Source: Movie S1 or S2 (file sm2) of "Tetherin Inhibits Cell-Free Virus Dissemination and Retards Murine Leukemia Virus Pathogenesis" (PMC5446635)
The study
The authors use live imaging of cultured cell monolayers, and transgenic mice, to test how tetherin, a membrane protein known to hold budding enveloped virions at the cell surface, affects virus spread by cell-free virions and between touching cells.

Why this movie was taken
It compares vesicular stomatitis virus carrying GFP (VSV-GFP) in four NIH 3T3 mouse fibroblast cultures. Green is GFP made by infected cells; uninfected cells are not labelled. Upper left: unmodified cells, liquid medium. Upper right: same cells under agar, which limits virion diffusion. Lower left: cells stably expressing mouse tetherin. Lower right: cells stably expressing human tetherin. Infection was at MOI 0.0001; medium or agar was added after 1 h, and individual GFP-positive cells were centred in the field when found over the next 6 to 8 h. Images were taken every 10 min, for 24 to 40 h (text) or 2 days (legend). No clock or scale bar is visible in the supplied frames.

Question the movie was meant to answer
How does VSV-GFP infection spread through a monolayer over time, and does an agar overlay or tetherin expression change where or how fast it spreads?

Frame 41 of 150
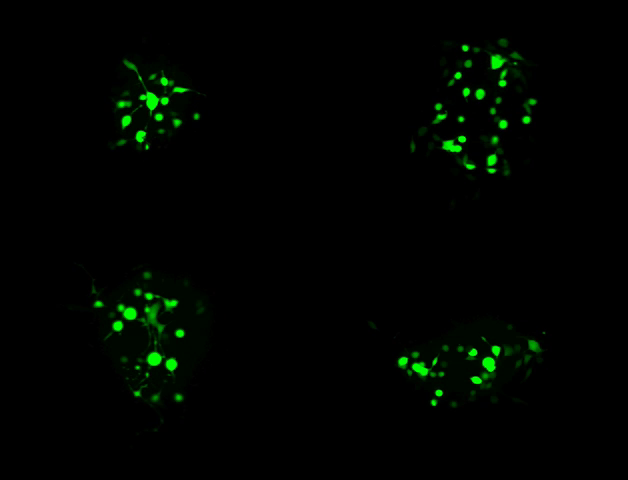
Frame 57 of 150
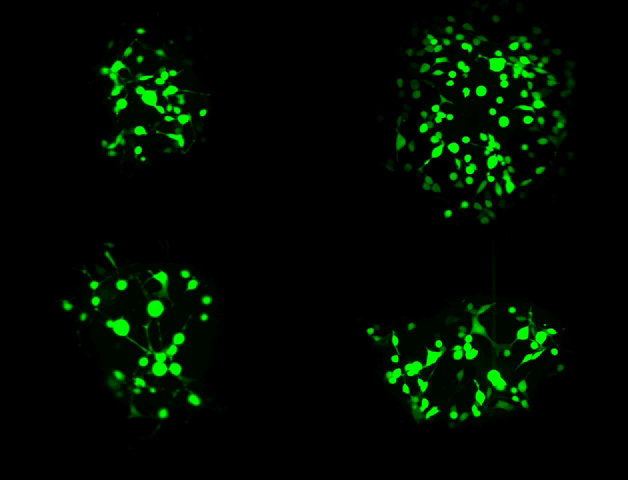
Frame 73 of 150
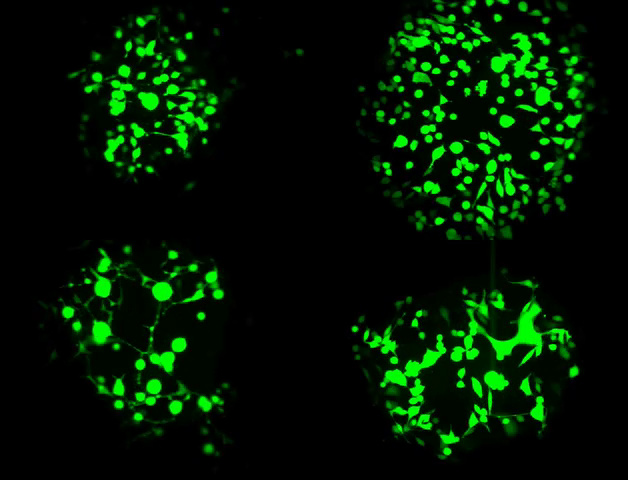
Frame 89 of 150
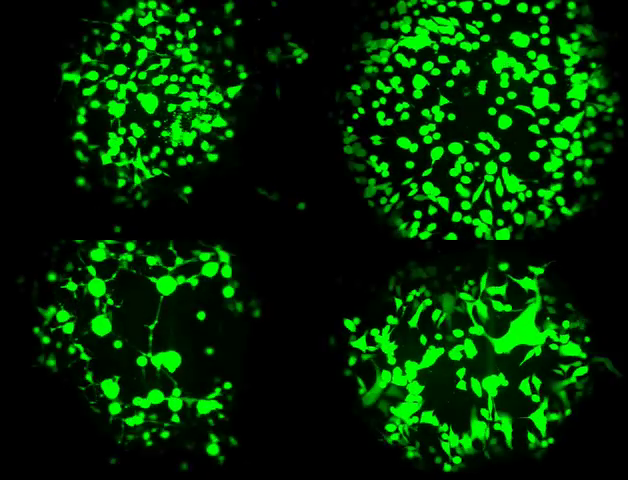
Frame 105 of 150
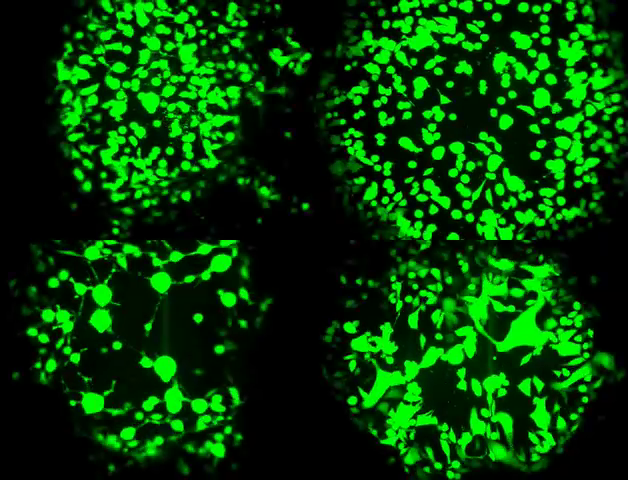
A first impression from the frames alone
Two separate intercellular threads zip into one, and a lasting GFP node forms where they meet. Seen: two parallel beaded threads join the sphere to the lower cluster at frames 57-64. A cross-link or branch point appears at about frame 67, the threads converge by 71, and one thread with a clear node remains from about 73-78. Established: adhesive or fluid membrane tethers under tension can coalesce to shorten total length. Inference: the threads are tensed and either adhere or fuse laterally. VSV G at the surface could fuse them, and tetherin-held virions could glue them. The notes treat the threads as simple retraction fibres and do not mention coalescence. Two threads crossing in projection is the main alternative.

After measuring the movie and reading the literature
Two cell threads zip into one
In one virus-infected, tetherin-expressing mouse cell layer, two thin threads hanging from one rounded cell closed from top to bottom into a single thread over about an hour, just after that cell merged with a neighbour and moved upward; this was seen clearly once.

As infected fibroblasts round up they stay joined by thin, beaded, GFP-filled threads. The first reader saw two of these become one. That happened, clearly once, in one panel of one movie; but the story around it changes. Tension, membrane fusion, and any role of viral G or tetherin could not be tested.

Two threads about 13 px apart at frames 62-64 close to one line by frame 74. At six heights the position-time plot shows a Y that closes later the lower one looks. Could the threads merely have swung together as their ends moved? At frames 67-69, yes. At frames 71-72 straight, unjoined legs should be 4-5 px apart at rows where only one line is seen, while a control made from the real threads is resolved in 17 of 17 rows at 4 px. So the threads are joined there, unless they were strongly bowed. No broken lower end is seen during the zip, and the product stays single for some 25 frames and is later drawn up in one piece. Brightness is equivocal: it rises above the sum, then falls, but the stem and a reference filament dim as well; width does not help.

Two parts of the observation fail. The node is not made at the meeting point: it is a bead already on the left thread at frame 53, carried sideways at constant height. Nor were the threads independent: at frames 43-50 one long body draws apart and leaves both as sides of one loop.

The reader also missed a preceding event. At frames 64-65 the sphere joins a neighbouring body, then rises about 12 px; a common stem appears and the Y runs down. Timing suggests a trigger; one case cannot prove it.

A fainter pair below becomes one at frames 69-72, but a broken strand would look the same. No clean case was found in sm1; MLV movies and no-tetherin panels offered no usable pairs in the frames viewed, so specificity to tetherin is open.

The best account is tension-driven zippering with contact between the legs. The searched text, legends, Fig. 1 and Fig. 2 of the paper do not show it; the text mentions enhanced syncytia only. Zippering is worked out for axons, and lateral nanotube fusion is discussed as hypothetical. What remains is a modest new setting for known mechanics.

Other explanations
- Side-by-side adhesion without fusion: favoured form of the best reading by prior knowledge of axons (inference). For: both upper beads persist. Width is uninformative.
- True lateral fusion or tube coalescence, with or without VSV G: for, one-piece retraction and the paper's report of enhanced syncytia; against, nothing decisive; no test possible here.
- Passive swinging together by moving end points, no sticking (about 0.12): fits f67-69; fails at f71-72 if legs are straight. Bowed legs could weaken that test.
- One thread broke and retracted (about 0.08): for, right thread looks detached at its top at f66, and signal falls at f74-75; against, Y at six heights, no free lower end. Loss of one strand after joining is not excluded.
- Crossing in projection (about 0.04): against, never re-separates in about 25 frames and leaves as one.
- Drift, repeated frames or compression (under 0.02): a check.
- Tetherin-held virions as glue: untested; no usable thread pairs without tetherin.

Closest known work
Nearest opened: PMC5478281 (Smit et al. 2017, passages). Axon shafts in culture zip together with moving Y points, set by tension against adhesion. Same: a moving Y closing two threads into one. Differs: axons, adhesion shown by electron microscopy, no virus. What is left as new is only the setting: one event between rounding, VSV-infected fibroblasts, following merger of the parent body with a neighbour.
PMC13105407 (opened, passages): review; nanotube bundles look like one tube by light microscopy, and lateral fusion is plausible but hypothetical.
PMC3211838 (opened, passages): cites a tube coalescence method for lipid tube diameter, referring to Cuvelier et al. 2005 (PMC1305367, could not be opened; title only).
PMC7666715 (opened): no useful passage.
PMC11473597, PMC10698254 (not opened; abstracts): migrasomes at junctions of retraction fibres; the node here predates the junction.
PMC6045571 (not opened; abstract): VSV G cell-cell fusion in about 1-2 min.

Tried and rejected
- Straight-line fit to extrapolate a Y apex: meaningless values, because legs curve and a side spur contaminates rows 325-326; no angle reported.
- Clean doubling of signal as proof of joining: rejected, since stem and reference filament also change.
- Line width as a test of one tube versus two: uninformative.
- The lower pair as a firm second case: withdrawn after close-up.
- Angular position-time plots in sm1: converging lines at f58-65 and f80-90 are fading or retracting side branches.
- Ten literature searches used; the tether-coalescence paper was unavailable.

